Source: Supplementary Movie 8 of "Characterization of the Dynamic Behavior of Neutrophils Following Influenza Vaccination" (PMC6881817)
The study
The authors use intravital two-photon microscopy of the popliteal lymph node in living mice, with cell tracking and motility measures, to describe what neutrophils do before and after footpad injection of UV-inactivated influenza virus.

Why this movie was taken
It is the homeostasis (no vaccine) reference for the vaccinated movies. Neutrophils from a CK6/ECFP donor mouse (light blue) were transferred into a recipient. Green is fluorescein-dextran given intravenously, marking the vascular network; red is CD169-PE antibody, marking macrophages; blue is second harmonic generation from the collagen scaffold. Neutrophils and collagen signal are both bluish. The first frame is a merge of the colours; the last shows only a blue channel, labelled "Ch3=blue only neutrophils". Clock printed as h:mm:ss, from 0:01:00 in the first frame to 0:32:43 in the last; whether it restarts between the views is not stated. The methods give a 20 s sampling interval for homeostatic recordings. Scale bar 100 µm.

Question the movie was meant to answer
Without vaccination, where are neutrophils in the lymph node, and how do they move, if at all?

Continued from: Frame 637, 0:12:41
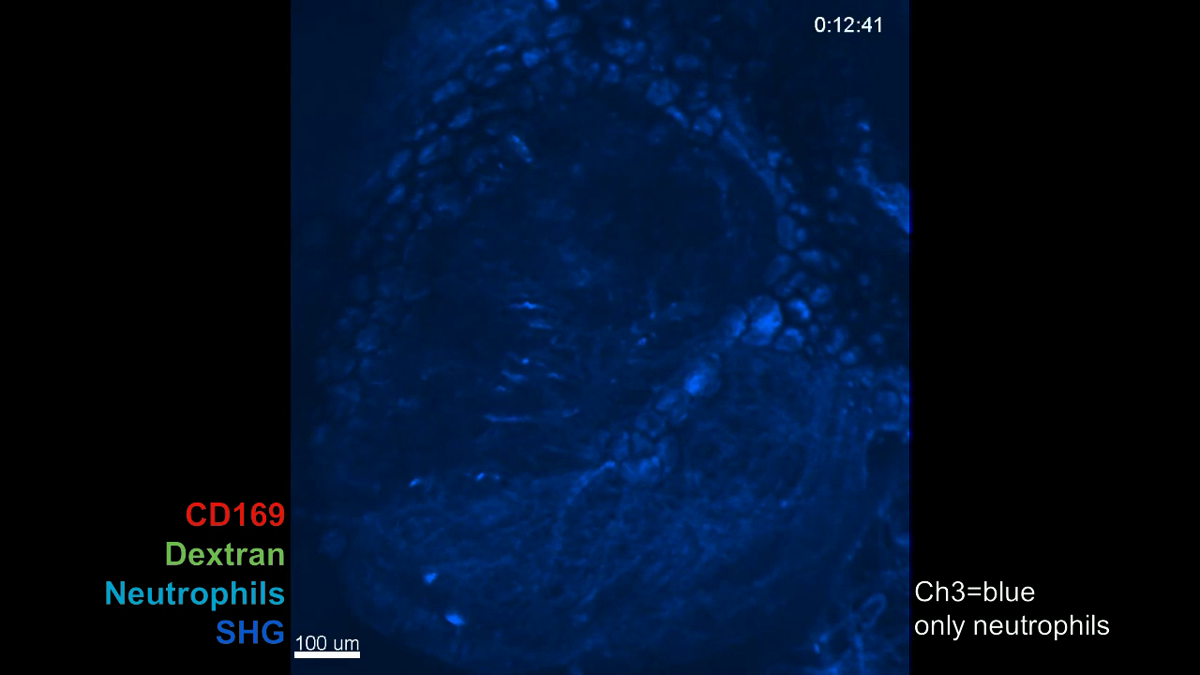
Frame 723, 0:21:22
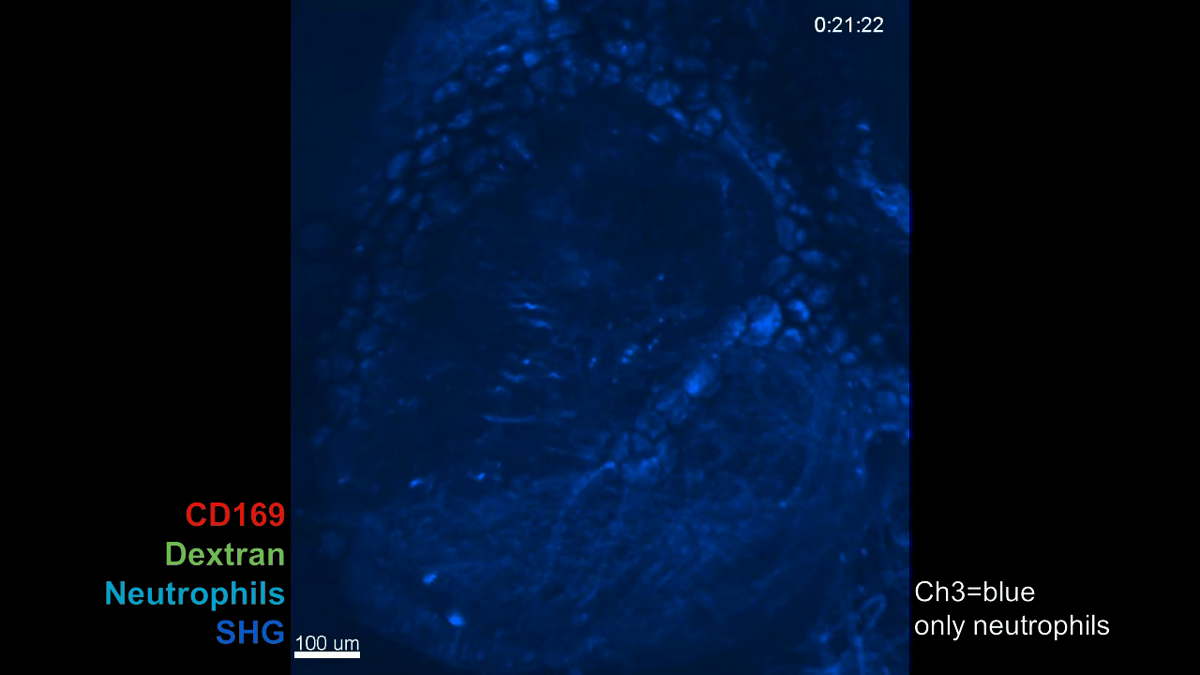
Neutrophils now form a lasting loose group beside the trunk venule, fed from its branches, so the passing wave is better read as local accumulation. About eight to ten bodies lie on and next to the trunk by 0:17:02, roughly five of them off the lumen by 10–20 µm. They spread to over 100 µm along the vessel at 0:18:22, and neighbours change places every minute or two, so they crawl actively without leaving. Tissue or the sheath around the venule is their likeliest place. Another body appears on the side branch near the follicle's lower edge by 0:17:02 and barely moves for four minutes, probably arrested there.

A second population becomes active outside the node. From about 0:14:00, bright bodies sit at the external band's outer edge and in the connective tissue beside it, and by 0:18:00–0:21:00 another creeps along the band's inner side. Among the left fat cells, one crawls about 40 µm from 0:19:02, at roughly 12 µm per minute.

The upper-left streak brightens and fades repeatedly and splits into two bodies at 0:18:22, inside a dextran-filled vessel, so these are probably cells passing or pausing in blood. The two bodies near the lower margin remain sessile, and the follicle interior remains empty.

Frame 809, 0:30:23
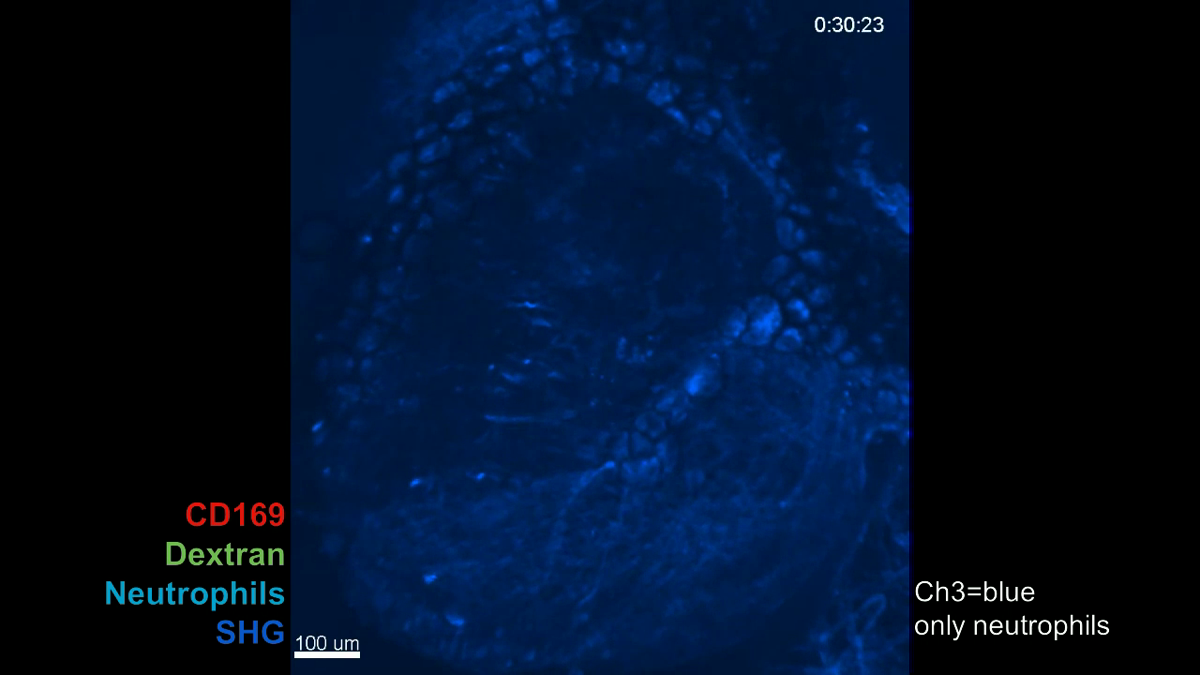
Neutrophils persist beside the trunk venule while others crawl at the node's margins. Several bodies remain beside the lumen throughout, about two at the lowest near 0:24:00 and again four to six by 0:28:00–0:30:00. They are a little dimmer and up to about 30 µm from its edge, as expected if they move gradually out or deeper. Static structures keep their brightness, so focal drift does not explain this. The cell paused on the side branch near the follicle moves down it from 0:24:00 and reaches the trunk by 0:27:23, matching the merge's track; it had only paused.

Among the fat cells at the left margin, bright bodies appear from 0:22:42. One shifts about 35–40 µm inward between 0:24:22 and 0:26:02, and another lingers higher on the margin by the end, supporting interstitial crawling. The untracked body lower on that margin also reappears, compact and newly arrived at about 0:30:00.

Along the external band, a cell continues up the node's edge at about 11 µm per minute, and several bodies scatter through the connective tissue outside it until about 0:26:00. The lower of the two sessile bodies dims by 0:30:23 while its neighbour does not, so that change is local. The follicle interior remains empty.

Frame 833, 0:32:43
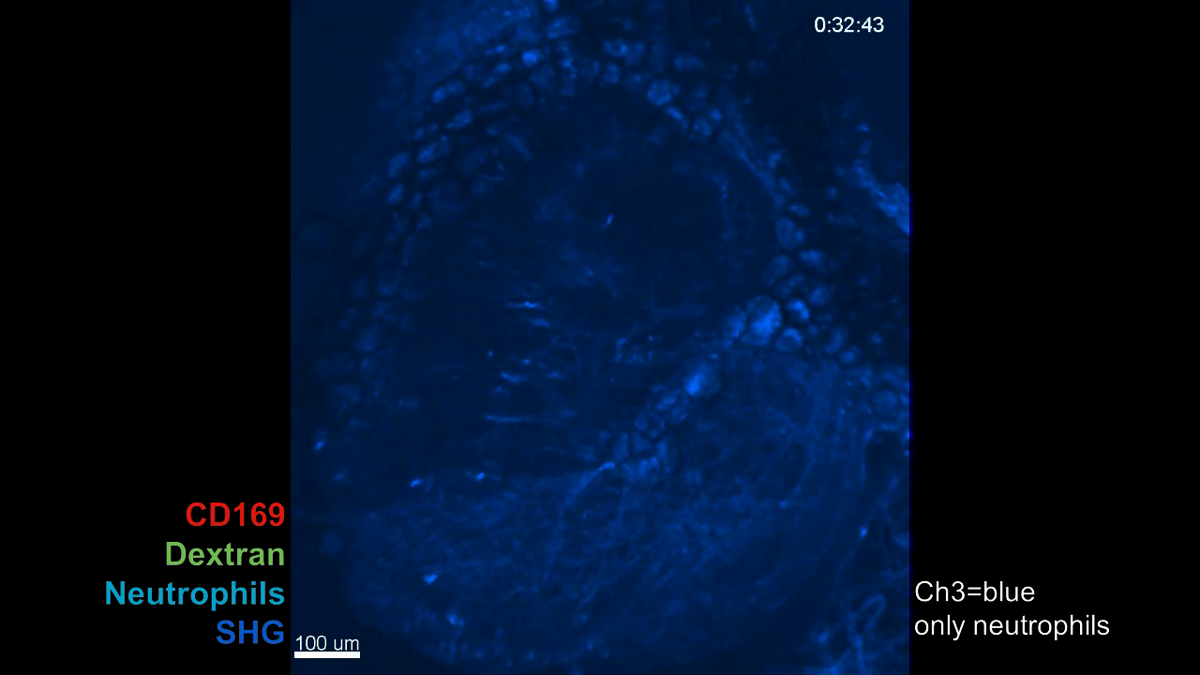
Neutrophil traffic stays local to the end, with the group beside the trunk still in place. About four bodies lie off the lumen there, faint and closely spaced, with little net movement over these two minutes, while small specks come and go on the vessel itself. Retention of this kind, without growth into a dense swarm, fits cells held around a venule rather than drawn to an injury.

On the left margin, the lower neutrophil candidate crawls along the node's edge. It hardly moves for the first minute, then stretches and covers about 25 µm by 0:32:23, and pauses. That pause-and-go pattern fits interstitial crawling. The cell higher on this margin stays put until 0:31:23 and is then gone, probably having left the imaged depth.

Among the central streaks, one compact body fades while its elongated neighbours persist, which supports a passing cell beside fixed collagen. The compact bodies in the lower node stay in place, though one is dimmer than before.

The follicle region is no longer strictly empty: a short, elongated body appears there at 0:32:43 only. It could be a neutrophil in a fine capillary or one moving into the imaged depth, but one sample can't show entry into follicle tissue.

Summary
The popliteal node filters lymph past CD169 macrophages and receives blood leukocytes through vessels marked by dextran. At rest, neutrophils crawled along these vessels, and a small group collected beside one of them. From 0:01:00, cells moved from side branches onto a trunk, probably a venule, at roughly 10–16 µm per minute. The neutrophil/collagen channel, a replay of the same recording from 0:00:00, showed more cells than the tracks: about three bodies at the trunk became six or seven by 0:08:00. From about 0:12:00 several lay beside the dextran-filled lumen, typically 10–20 µm from its edge, and two to six stayed there to the end, shifting places. Other cells crawled outside the node: at the external dextran band and its connective tissue from about 0:14:00, and among the left fat cells from about 0:19:00. A few compact bodies in the lower node hardly moved. The follicle interior stayed almost empty; one short body appeared at 0:32:43. Meanwhile dextran rose first in the external band, then at the lower margin and CD169 band, most of it by about 0:16:00, and later at the upper margin, while blood vessels slowly dimmed.

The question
The movie largely answers this. Without vaccination, neutrophils are few. They lie in vessels, beside one venule, and in connective and fat tissue at the node's edge, and rarely if ever in the follicle. Many crawl at about 8–16 µm per minute, some pause and a few stay put. They form a loose perivascular group but no dense swarm. The 0:19:22 merge best shows tracked cells on the trunk and untracked ones beside it; the single-channel frames at 0:12:41, 0:21:22 and 0:30:23 show the group persisting. This agrees with other work in which neutrophils enter resting nodes through high endothelial venules and lie mostly outside vessels (PMC6754587). Cells and collagen share the channel, cells over a vessel may lie above or below it, freely flowing cells would be missed at 20 s sampling, and only transferred cells are labelled, so total numbers remain open.

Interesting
First, neutrophils gathered beside one stretch of the trunk and stayed for some twenty minutes. It may be an exit hot spot where cells linger in the venule's sheath, as lymphocytes do (PMC9715433). I am confident they lie outside the visible lumen, but only moderately that they crossed the wall there, because no crossing was resolved. Labelling endothelium and its reticular sheath in three dimensions, and blocking PNAd or Mac-1, would test it.

Second, neutrophils crawled outside the node, along the external band and among fat cells, and more were seen there as imaging went on. Surrounding tissue may be a normal patrol route, or surgery and imaging may have mildly irritated it. I am confident of the movement, not of the cause. Comparing early and late imaging, and less exposed nodes, would help.

Third, dextran filled the external band and then the node's edge while blood vessels dimmed. Leaked tracer probably drains as lymph toward the sinus. I am confident of the order and that focal drift is not the cause. Macrophage capture is less certain: the CD169 signal there also rose by about half, so mixing between the two signals could contribute to their overlap. A larger dextran, a lymphatic vessel label, or sectioning the node for intracellular dextran would separate these.

